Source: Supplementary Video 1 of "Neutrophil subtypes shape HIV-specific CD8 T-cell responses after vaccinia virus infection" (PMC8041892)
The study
The authors infect mice intraperitoneally with NYVAC-C Δ3, an attenuated vaccinia virus vector carrying HIV antigens, and compare two neutrophil subtypes, called Nα and Nβ, in the tissues they reach.

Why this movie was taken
It is one of a pair, one per subtype, used to measure cell motility in the spleen. GFP+ neutrophils from the bone marrow of UBC-GFP mice were injected intravenously into infected C57BL/6J mice, and the exposed spleen of the anaesthetised animal was imaged by two-photon intravital microscopy from 4 to 5 h after infection. Cells were sorted into subtypes by their measured volume in the images (Nα below 1000 µm³); this movie is of Nα. In the paper's figure Nα are drawn in grey; here the cells appear grey and the white lines appear to be their computed tracks, drawn whole from the first frame. The blue background is not explained. Single panel, Z stacks about every 30 s; printed clock 0:00:00 to 0:51:13. Scale bar 50 µm.

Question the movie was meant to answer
How do Nα neutrophils move in the spleen during this period: how far, how fast and in what pattern?

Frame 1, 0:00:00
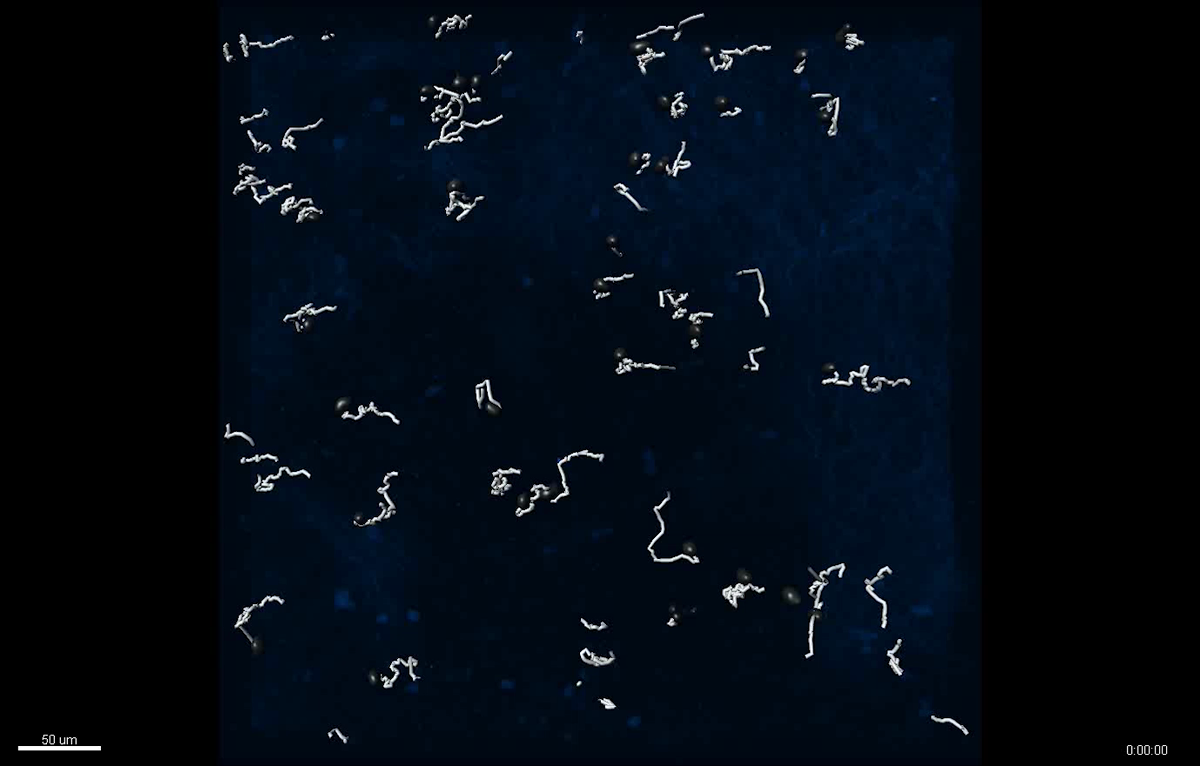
These are donor GFP+ neutrophils that have lodged in the spleen of a mouse infected with vaccinia vector about 4 h earlier, and the movie asks how the smaller subtype, Nα, moves there. Neutrophils generally crawl in an amoeboid way: actin pushes the front forward, myosin contracts the rear, and chemoattractant receptors bias the direction. In the spleen they arrive by blood and can patrol the red pulp or gather at sites of infection or cell death. In mouse spleen, two-photon light reaches only about 100 µm below the capsule, which is red pulp (PMC13721799), so this is probably red pulp, though no marker shows that. The faint background could be autofluorescence or collagen signal.

At the start, the Nα are scattered mostly as single cells, about 8–10 µm across, with one loose group and no large swarm of Nα. They are not alone: the matching Nβ movie shows about 45 larger neutrophils in this same field, hidden here. Smooth outlines look like computed surfaces, so they say little about polarity. The tracks, already drawn whole, summarise movement still to come: many are tight knots about 20–30 µm wide, while others include straighter runs reaching roughly 50 µm. Several tracks also share a roughly parallel stretch, which a common cue or a shift of the whole tissue could draw. Tracks without a cell probably belong to neutrophils that enter the imaged volume or are detected later. Speed cannot be judged yet.

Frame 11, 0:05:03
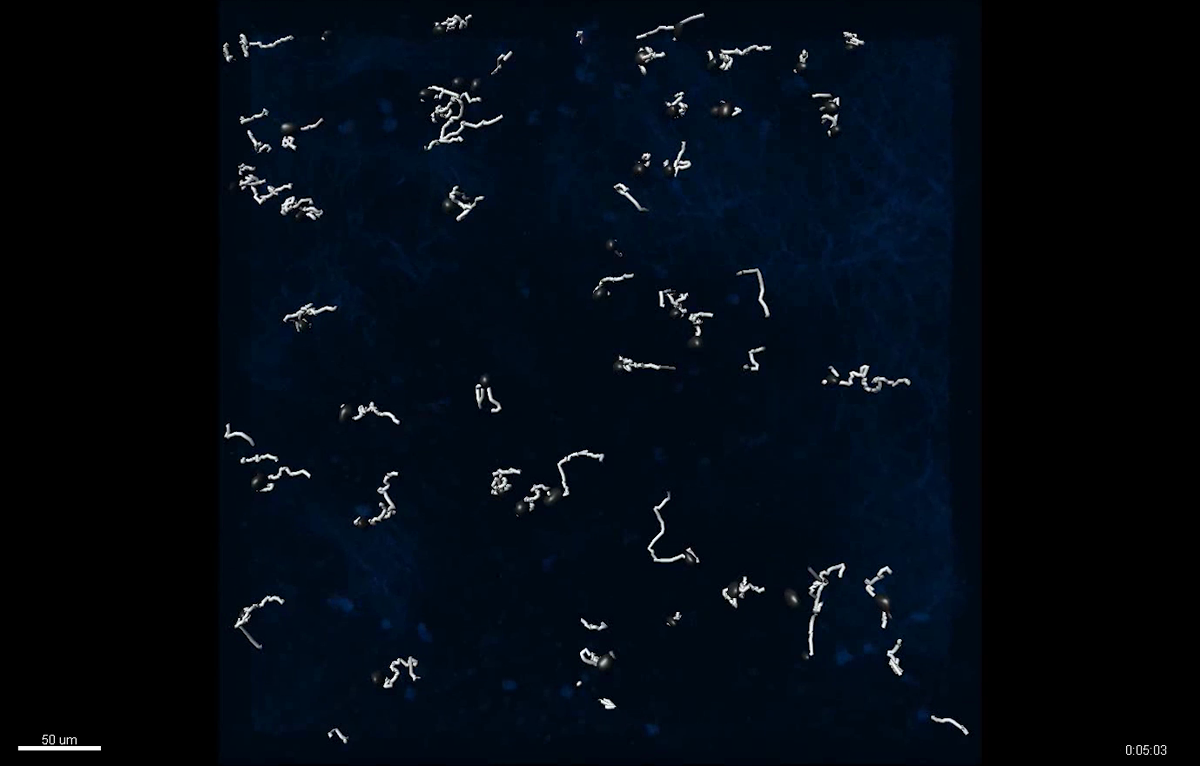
Most Nα stay near where they began while a minority travel, so the population is behaving unevenly rather than migrating together. Many shift only about 4–10 µm in five minutes, roughly a cell diameter or less. Much of that shift is in the same direction, so part is probably tissue drift rather than crawling. One cell clearly goes against it: the neutrophil on the narrow hairpin track moves about 15–17 µm from one limb to its bend, some 3 µm/min net, which fits active amoeboid crawling.

Several neutrophils now occupy tracks that were empty at the start, supporting the earlier reading of late detection or entry. They may have crawled in from another depth, arrived by blood, or only now passed the volume cut-off; the movie cannot separate these. The loose group shows no clear recruitment. Pausing cells may be held by adhesion or confined by the reticular meshwork, but neither is labelled.

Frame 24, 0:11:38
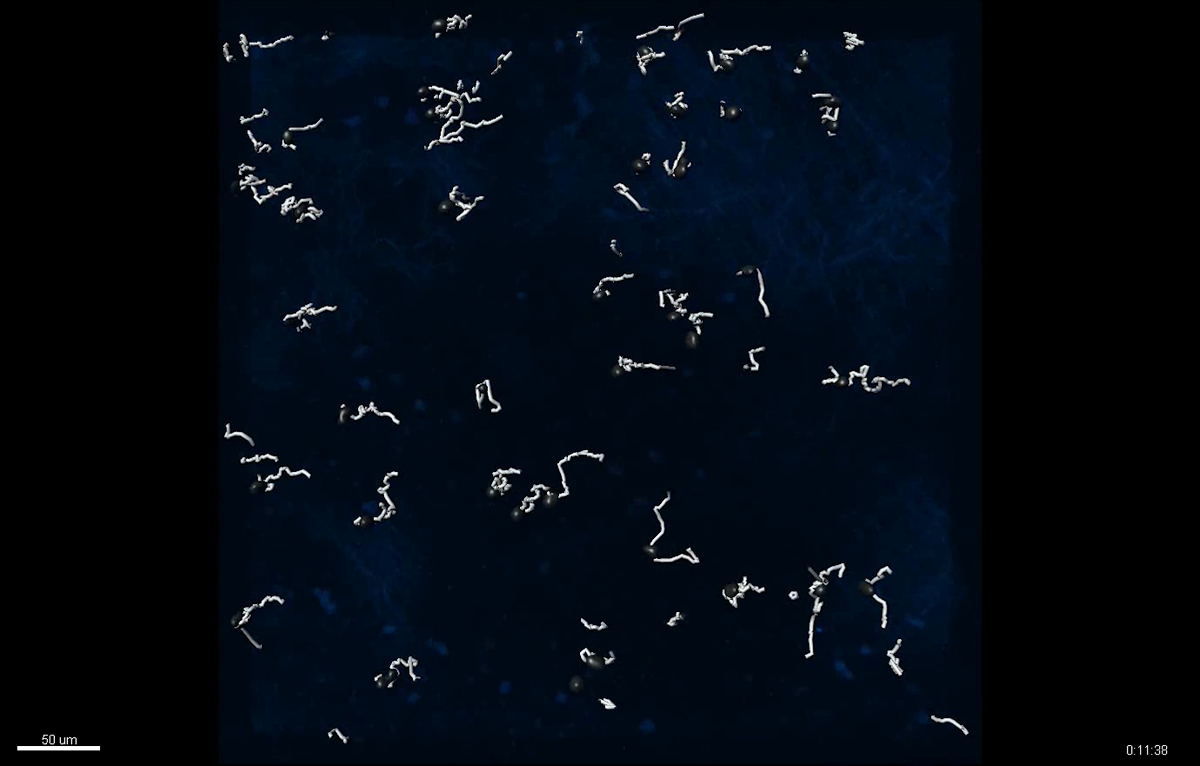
The Nα now show that they can switch to rapid, directed crawling while most of their neighbours stay put. One neutrophil first appears at about 8 min at the far end of a bent track that was empty before. It runs up the long limb, turns sharply at the corner and is on the short limb by 11:38. That is roughly 35–40 µm in 3.5 min, or about 10 µm/min, well above the hairpin cell's earlier 3 µm/min. Nearby cells barely shift, so tissue drift cannot explain it. Sustained actin protrusion at one front would produce such a run; the turn could reflect a new local cue or a physical path in the reticular meshwork. The hairpin cell itself goes over its bend, down the second limb and partly back, so its front can reverse within minutes.

Another cell advances more slowly, about 25 µm along its curved track. A neutrophil in the lower part of the field has vanished, and the matching Nβ movie shows no larger cell there, so lost depth or detection is likelier than growth past the volume cut-off. Two members of the loose group drop out at 10:07, and there a larger Nβ object does take their place at once: they were probably merged or reclassified, not lost from the tissue. Nα gather at no common site, so this still looks like individual searching rather than swarming.

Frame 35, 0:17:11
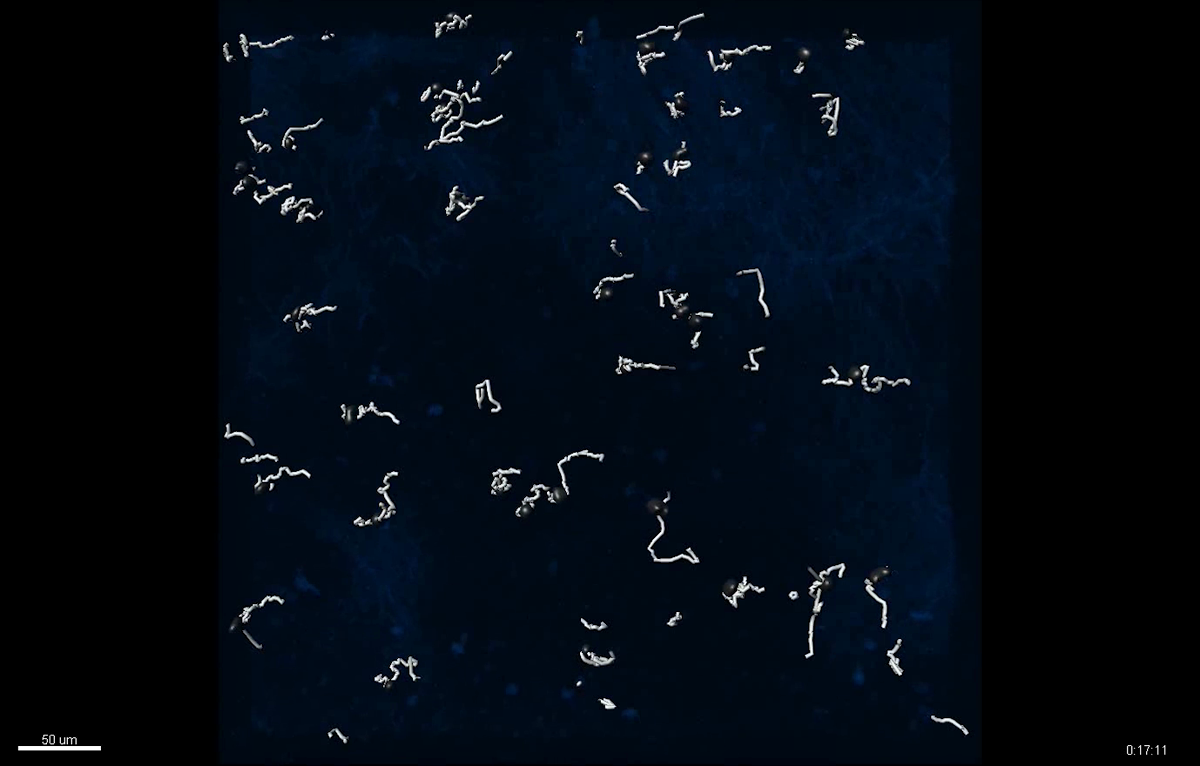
The Nα keep to their mixed behaviour, and the most sustained movement comes from a persistent traveller rather than a new sprinter. The neutrophil that had come round the curved track continues up its other limb, covering about 26 µm in 5.5 min (roughly 5 µm/min). Most of that comes in the first few minutes, then it slows. With its earlier advance, it has travelled some 50 µm, which suggests a front-rear polarity stable enough to survive the turn.

One elongated neutrophil shifts about 12 µm toward a close neighbour and rounds up. Elongation fits a crawling cell, and the approach could be chance or short-range attraction; no other Nα converge, so this is not a swarm.

The fast runner reaches the end of its track, is last seen there at 13:09 and then disappears; the matching Nβ movie shows no larger cell taking its place, so it probably left the imaged depth or was missed. Two cells in the upper right end differently: between 13:09 and 14:10 each is replaced on the spot by an Nβ object. The volume cut-off therefore moves some neutrophils from one subtype to the other during the recording. Nothing here demonstrates death. Most remaining cells move less than about one diameter.

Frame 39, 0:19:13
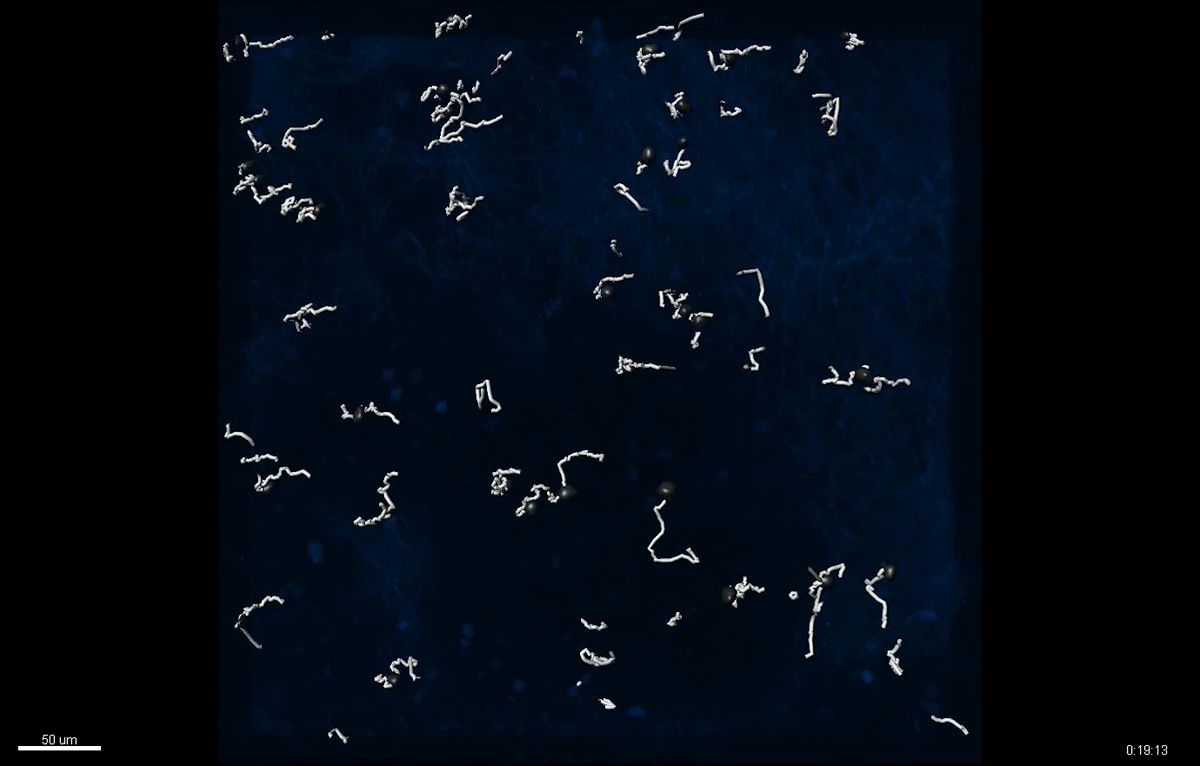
The Nα stay in their mostly local, slow mode over these two minutes, and no new fast run begins. The persistent traveller has not stopped: it climbs a further 11 µm or so to the far end of its curved track, at about 5 µm/min. The slowing noted earlier was therefore a brief lull, consistent with a front-rear axis that survives a pause.

Most other neutrophils shift only 2–6 µm, often the same way. A faint background spot moves by a similar 3–4 µm, strengthening the case that tissue drift accounts for much of this apparent motility. It also inflates the traveller's speed slightly.

Several slow cells drop out while at least two appear on tracks already drawn, so the tracked population keeps turning over through depth changes, the volume cut-off or detection. No cluster grows, so there is still no sign of swarming.

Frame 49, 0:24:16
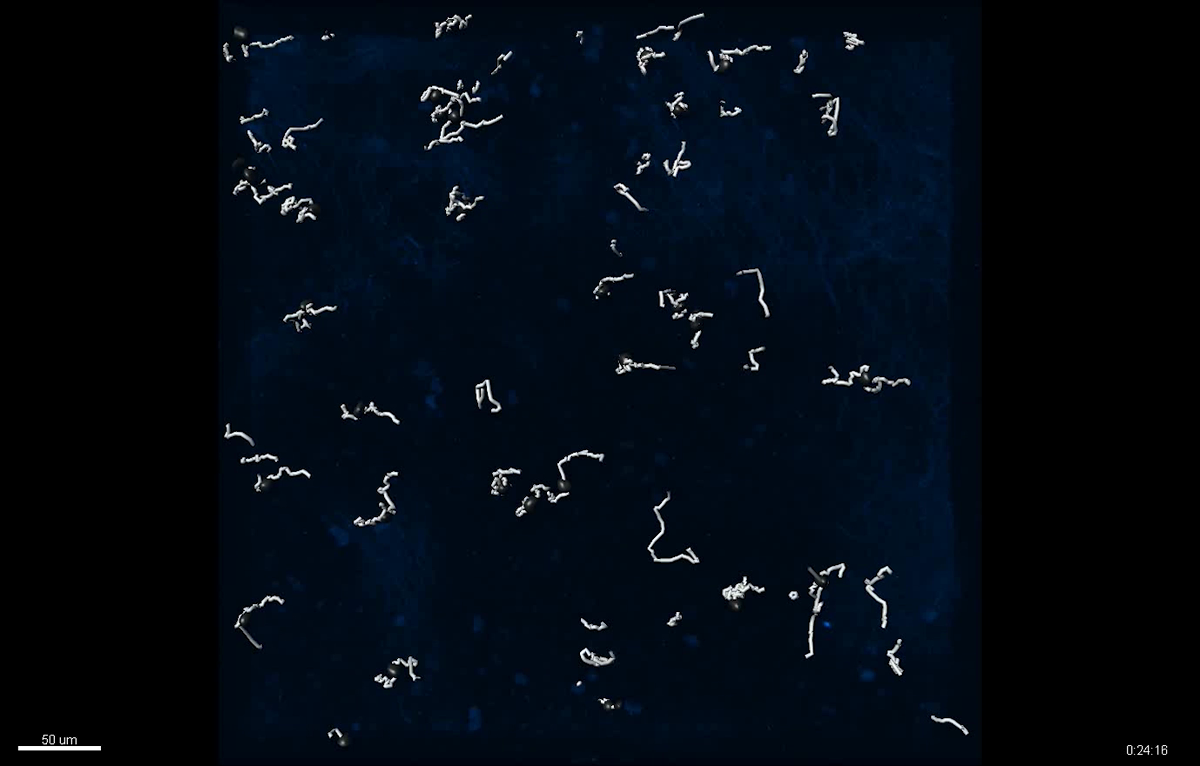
The Nα spend these five minutes almost entirely in their local mode, and no sustained run replaces the persistent traveller. That cell is already gone at 19:43, immediately after reaching the end of its track. Its last visible behaviour was directed movement and no larger Nβ object takes its place in the matching movie, so crawling out of the imaged depth is plausible, although lost detection would look the same.

Most neutrophils that can be followed throughout stay within about a cell diameter. A close pair in the centre remains side by side for the whole interval without drawing in other Nα, which argues against swarm initiation there. Adhesion or a tight reticular niche probably holds such cells while their fronts make short, unproductive excursions.

An ovoid neutrophil nearby also barely moves before vanishing between 22:14 and 22:45. In the matching Nβ movie two larger neutrophils flank it, and at 22:45 they become one object covering its position. The small cell was probably absorbed into a merged surface as the three came into contact, so it need not have left. Loss is therefore not confined to fast cells, and track endings cannot be read as departures. A few cells reappear elsewhere, again on tracks already drawn.

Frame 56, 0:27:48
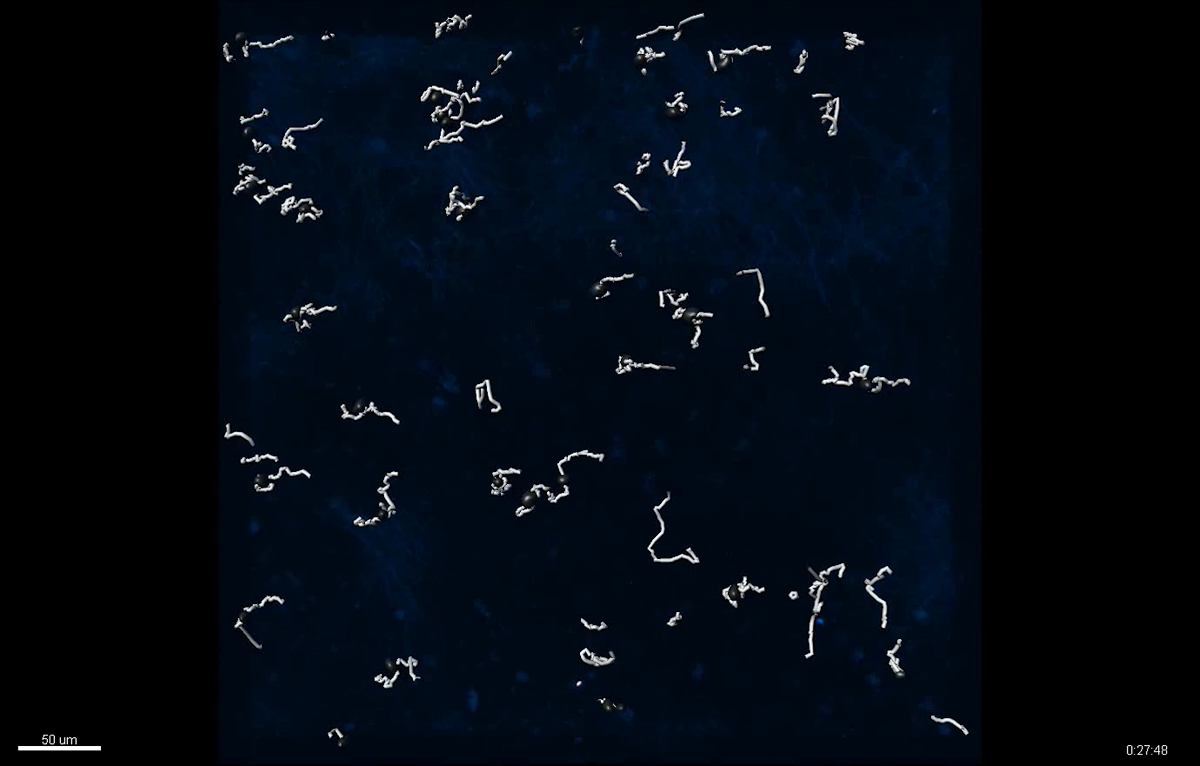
The Nα remain in their local mode for these three and a half minutes, and none makes a run like the earlier sprinter or the persistent traveller. Nearly every neutrophil that can be followed shifts only about 2–5 µm, less than a cell diameter. A bright background spot in the lower part of the field moves about 4 µm in the same general direction as several cells, so tissue drift may account for much of even this small movement.

The neutrophil in the centre stays within its knot of track, and no others join it, so there is still no sign of swarming. Adhesion or confinement in the reticular meshwork probably holds such cells, but arrested polarity would look the same.

The faint fibrous background also changes across the field. If this reflects a small change in tissue depth, drift could help explain why slow cells appear and disappear without crawling far.

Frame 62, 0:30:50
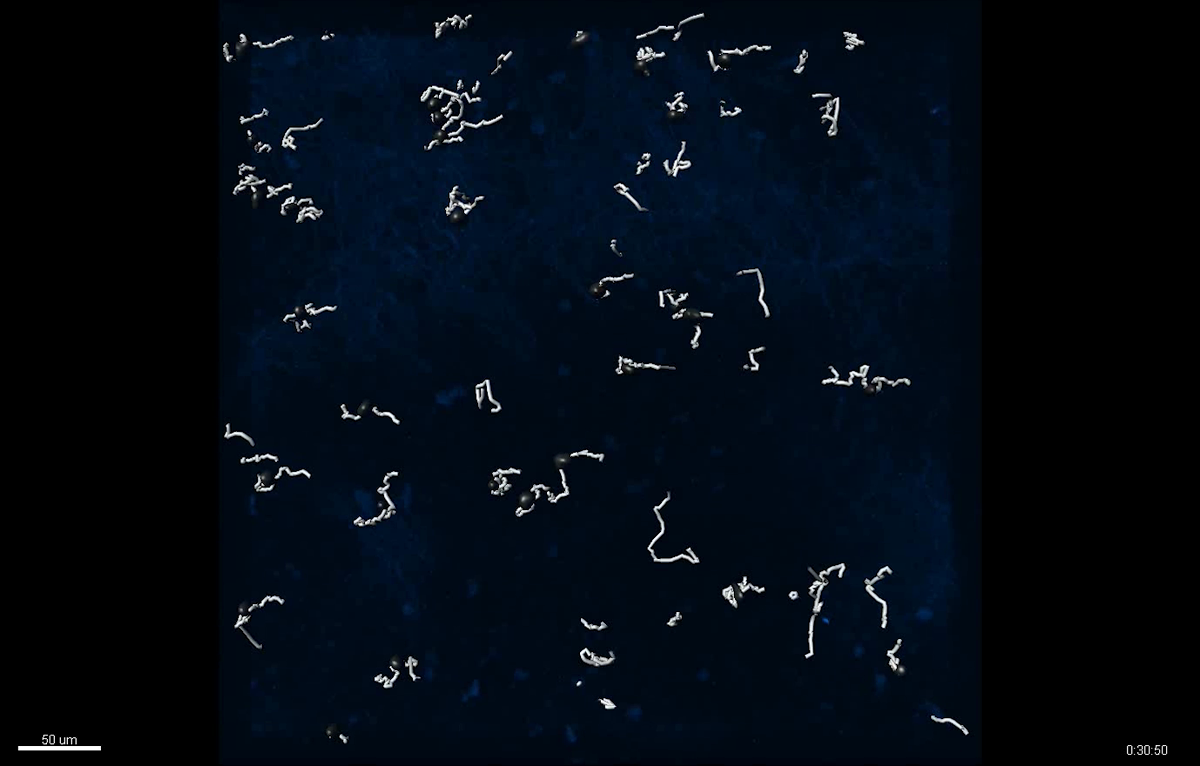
Two Nα break from the local mode with short bursts of crawling. The neutrophil below the centre climbs the upright limb of its track to the corner, about 12 µm, mostly within the first minute and a half, so its brief speed is roughly 8 µm/min. It then sits at the corner for the rest of the interval. Midway its surface shrinks to small pieces at both ends of the step, as a thinly stretched cell might, though patchy detection would look similar. Its close neighbour barely moves and common drift is only about 1 µm, so drift cannot explain the run. A front of actin protrusion probably formed and then stalled or began to reorient; a physical branch point in the meshwork could also hold the cell there.

The lower member of the loose group also moves, sliding about 10 µm down its track, mostly in one minute, and so away from the others. A third cell becomes distinct between them at about the same time, having been partly hidden behind the tracks. The group is spreading rather than recruiting.

Most other Nα move less than a diameter. Another neutrophil near the lower edge is lost, continuing the turnover.

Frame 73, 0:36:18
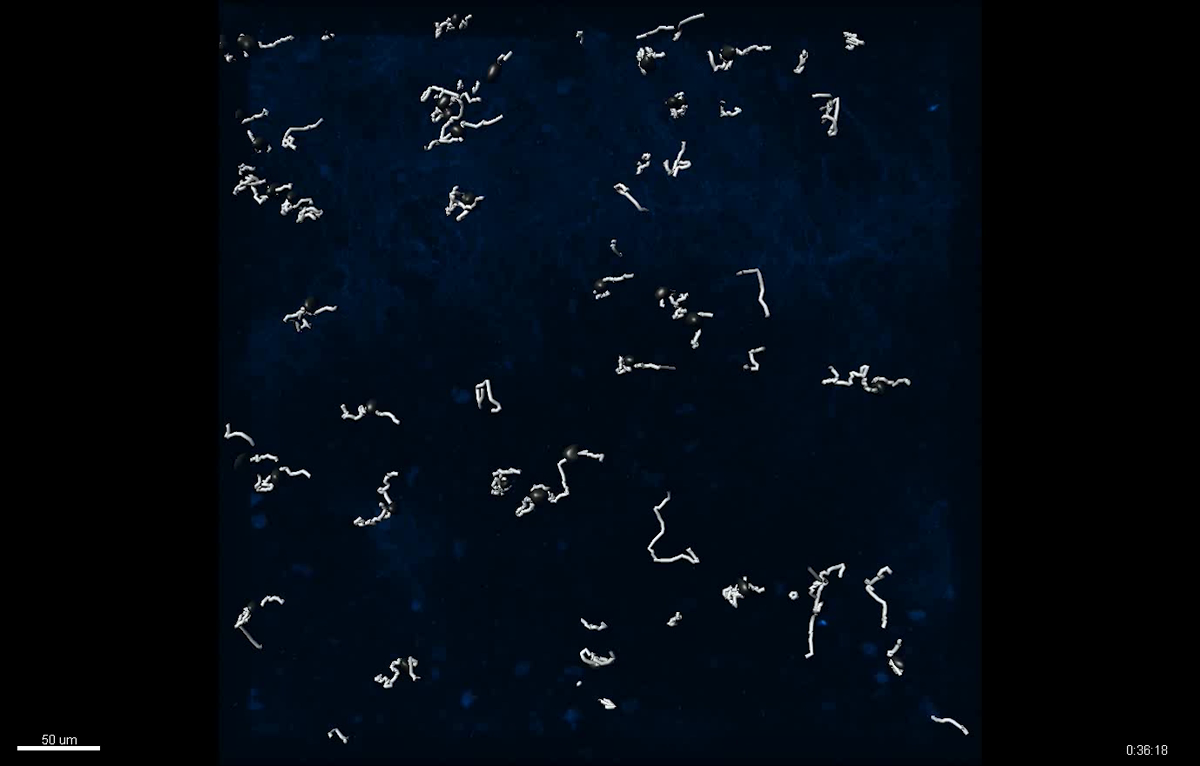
The Nα stay mostly in their slow, local mode, but one makes a brief burst without leaving its home patch. In the tangled track left of the upper centre, a neutrophil lengthens, then shifts about 10 µm across its own knot between 34:49 and 36:18, roughly 7 µm/min. Its surface nearly disappears midway, so it may have squeezed through a gap or changed depth. This shows that a tight knot can be drawn by a cell crawling back and forth, not only by an arrested one.

The neutrophil that stalled at the corner below the centre edges about 7–8 µm onto the next limb, mostly late in the interval. Its close neighbour and several cells farther to the left shift by a similar amount in the same direction, and common drift of 3–4 µm could account for about half of this step. It does not yet show a restored crawling front. A bright background spot in the lower part of the field hardly moves, so any drift must be uneven across the field or between depths.

Near the centre, a neutrophil appears at about 34:18 on a previously empty track, shifts roughly 5 µm and briefly looks elongated, as a polarising cell might. It stays about 25 µm from the resident cell, which does not approach it, so this is not clear recruitment. Other cells also appear or are lost, probably for the same mix of depth changes, surface merging and detection limits.

